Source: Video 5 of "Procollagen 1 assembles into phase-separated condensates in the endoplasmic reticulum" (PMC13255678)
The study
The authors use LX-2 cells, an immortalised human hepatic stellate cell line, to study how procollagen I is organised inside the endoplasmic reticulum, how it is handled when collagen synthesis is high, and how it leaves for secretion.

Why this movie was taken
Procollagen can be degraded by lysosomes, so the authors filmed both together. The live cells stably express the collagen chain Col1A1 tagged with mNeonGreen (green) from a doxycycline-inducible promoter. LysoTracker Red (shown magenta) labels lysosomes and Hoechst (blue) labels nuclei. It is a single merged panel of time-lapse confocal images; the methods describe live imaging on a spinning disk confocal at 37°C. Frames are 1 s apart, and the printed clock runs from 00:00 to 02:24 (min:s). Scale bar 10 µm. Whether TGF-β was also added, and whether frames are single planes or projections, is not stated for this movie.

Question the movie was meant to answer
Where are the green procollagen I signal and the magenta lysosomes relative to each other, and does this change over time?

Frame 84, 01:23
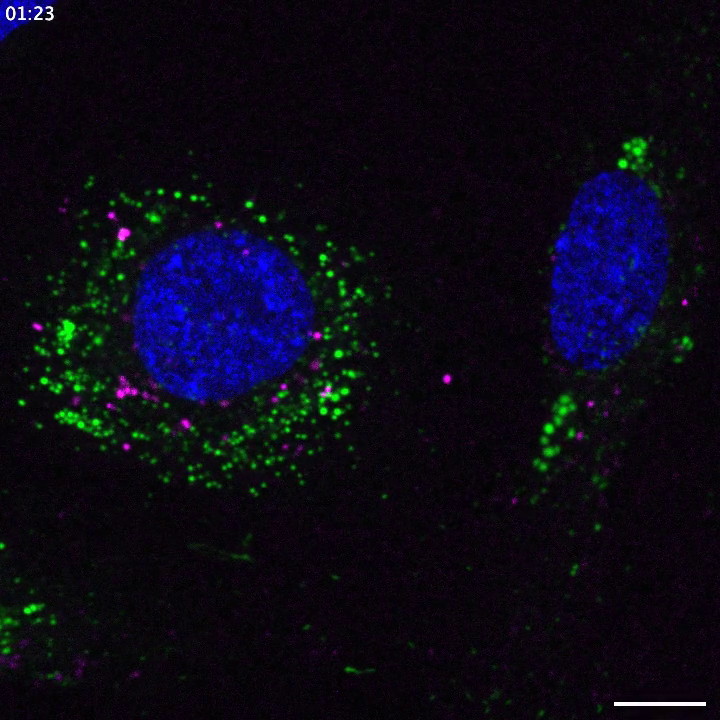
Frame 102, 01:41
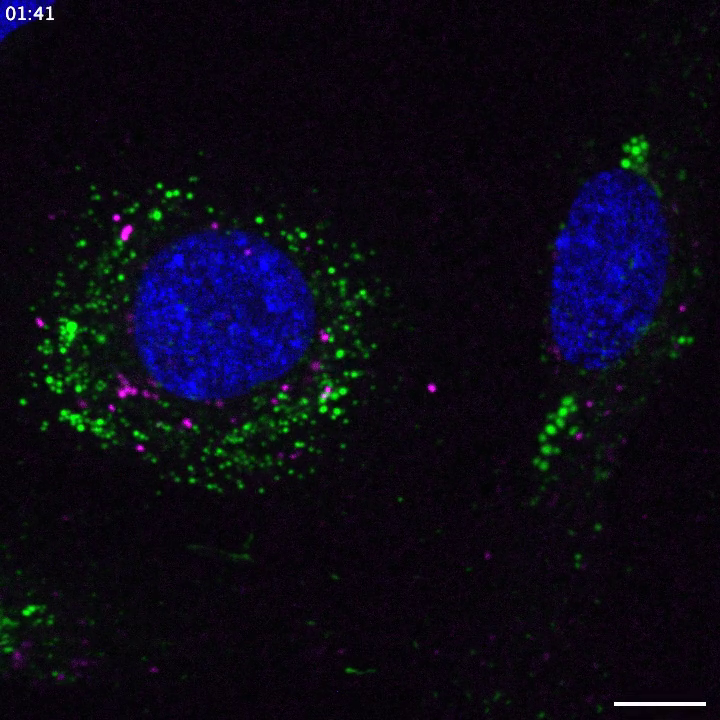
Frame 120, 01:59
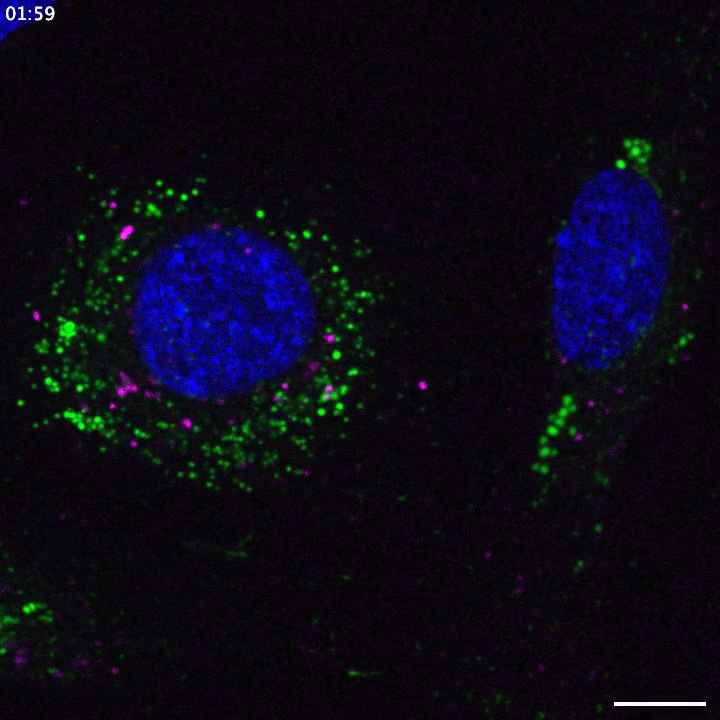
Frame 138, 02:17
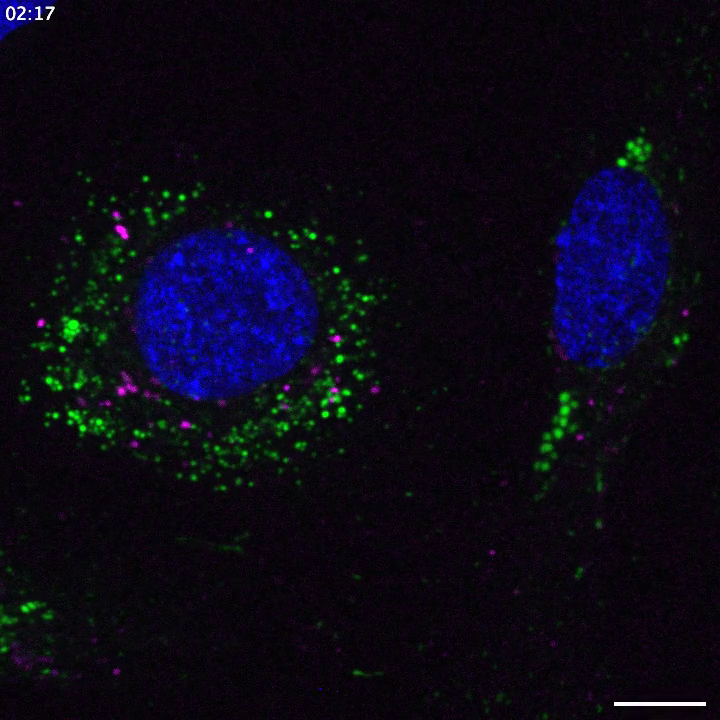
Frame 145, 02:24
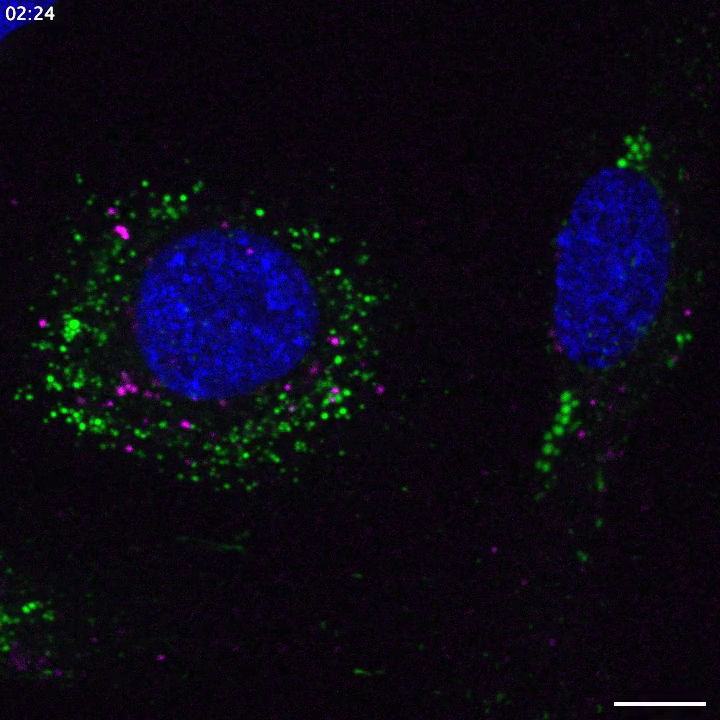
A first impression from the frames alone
An irregular procollagen clump rounds up into one smooth, bright body with no lysosome beside it. In the frames this clump is irregular and granular for more than a minute. It gains a smooth round head with a tail at about 01:26-01:36, and by about 02:00 it is a compact round body (about 1.3 µm in the earlier notes). No LysoTracker signal joins it. Rounding over tens of seconds is established behaviour for liquid-like material under surface tension, and it is unexpected for rigid trimers packed as a solid. My inference is that procollagen foci in this cell can fuse and relax like droplets, and that growth of large foci here does not need a lysosome. A change in depth, or swelling of a membrane-bound ER domain, could look the same.

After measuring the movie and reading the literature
Procollagen clump tidies up; fusion not shown
One of five procollagen clumps examined in a liver-derived cell line went from ragged to more compact over about a minute, ending as a round blob beside several smaller ones with no lysosome touching it; this fits the droplet-like behaviour the paper already reports, but the overexposed clip does not show that pieces fused.

What counts against the claim comes first. The clump does not end as one body: the number of separate bodies in its region does not fall, and the last frames show a round head with several small spheres. With the tail stripped off, the head is no rounder late than early at matched brightness, 0.82 against 0.83. At a lower brightness level the outline is nearly as compact at the start as at the end, with a ragged phase between. The early clump is overexposed, so a round core could have been there throughout. The tests that would decide, a z-stack, an ER-membrane marker and unclipped intensities, cannot be run on this file.

What remains is real but narrow. In the rounder cell the clump is lobed at 00:30-01:00 and compact after two minutes. At the upper level, corrected for its own fading, solidity goes from 0.73 to 0.91 at nearly constant area. Focus measures are stable. The path is stop-start: a compact head is already separate at 01:09-01:19, rejoins the tail, and a lobe detaches at frames 96-98. This is 1 of 5 clumps. A lower-left clump spreads into a chain of spheres, the right cluster breaks into single foci, and two groups in the neighbour cell show no trend.

No lysosome joins: the gap is 1.45-2.42 µm in 25 of 25 sampled frames. The clump is nevertheless not unusually far from lysosomes for this cell, and two minutes on one clump say little about what growth of large foci requires.

My reading is that touching procollagen condensates rearranged, with about 55% confidence. The shape change and lobe separation are seen; liquid state, surface tension and fusion are untested here. The first reader's inference that procollagen foci fuse and relax like droplets is the source paper's own claim, and its evidence is better: one measured Video 1 event joins and rounds in about 20 s at roughly constant area, and bleached condensates recover. Its text reports frequent fusion and fission. Fig. 3 A shows stills of this movie but enlarges the neighbour cell, and Fig. S2 B shows low lysosome overlap in 21 cells. PDIA6 condensates in the ER behave alike; an earlier study treated procollagen I puncta as aggregates, which this clip cannot settle.

Verdict: a modest real change, misdescribed as one body, with nothing beyond the paper except this single clump.

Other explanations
(1) A round core present from the start, hidden by clipping among touching neighbours, later revealed. For: flat stripped-head roundness, about 100 clipped pixels, compact head by frame 70. Against: outline compaction from 31-60 at constant area under local correction. About 0.25 as the main story.
(2) Coalescence then surface-tension rounding (the first reader). For: Video 1, 1 event. Against: body count does not fall, several bodies remain, no merging into the head was resolved. About 0.12 as the main story.
(3) Tumbling or change in depth of a cluster. For: one view only, plane or projection not stated; the ragged-compact-ragged sequence is allowed. Against: stable focus measures, lobe separating in 2 s. About 0.08 or a little more; not excluded.
(4) Reshaping of a membrane-bound ER domain. Untestable without an ER marker; could also accompany the best explanation.
(5) A cell-wide tendency to round. Against: 1 of 5 clumps; the lower-left clump spreads into a chain of spheres (level-150 circularity 0.50-0.59 to 0.44).

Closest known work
Nearest: PMC13255678, the source paper (opened, passages and figures): same cells and tag, reports fusion, fission, FRAP recovery and separation from lysosomes. Left as new: only this one clump's ragged-to-compact sequence, n = 1.
PMC12431857 (opened, passages): PDIA6 condensates in the ER, fission and fusion, FRAP t1/2 78 s; different protein.
PMC8486381 (opened, passages): Akita proinsulin puncta act as ER condensates, but hCOL1A1 puncta in FAM134B-depleted cells recover less after bleaching (about 60% against about 90% in the network) and are treated as aggregates; contrary for procollagen I.
PMC8993113 (opened, passages): Z-alpha-1-antitrypsin turns solid in ER inclusions; a contrast.
PMC8514506 (search abstract only): condensate droplet fusion dynamics measured with optically trapped beads.
PMC6331724 (search abstract only): ER-phagy of misfolded procollagen.

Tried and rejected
First crop missed the clump; redone. Bleaching, clipping, drift and focus checked. Because the cell-wide correction (to 0.59) overstates fading of this clump (its own signal to 0.75), shape was remeasured with local correction in five clumps: the doubling of head area seen with cell-wide correction (1.26 to 2.55 µm²) is rejected, as clump area is nearly constant with local correction. The right cluster also becomes rounder at the upper level (circularity 0.46 to 0.94), but its area falls from 90 to 32 px and its level-150 body count rises from 5.9 to 8.6, so this is break-up to single foci, not rounding of a clump. Neighbour row and neighbour top show no trend (upper-level circularity 0.94-0.97 throughout, local). Lysosome distance is not special: 1.45-2.42 µm edge-based, against 2.24 µm (25th percentile) and 3.73 µm (median) centre-based for other foci, so the clump is not unusually far from lysosomes.

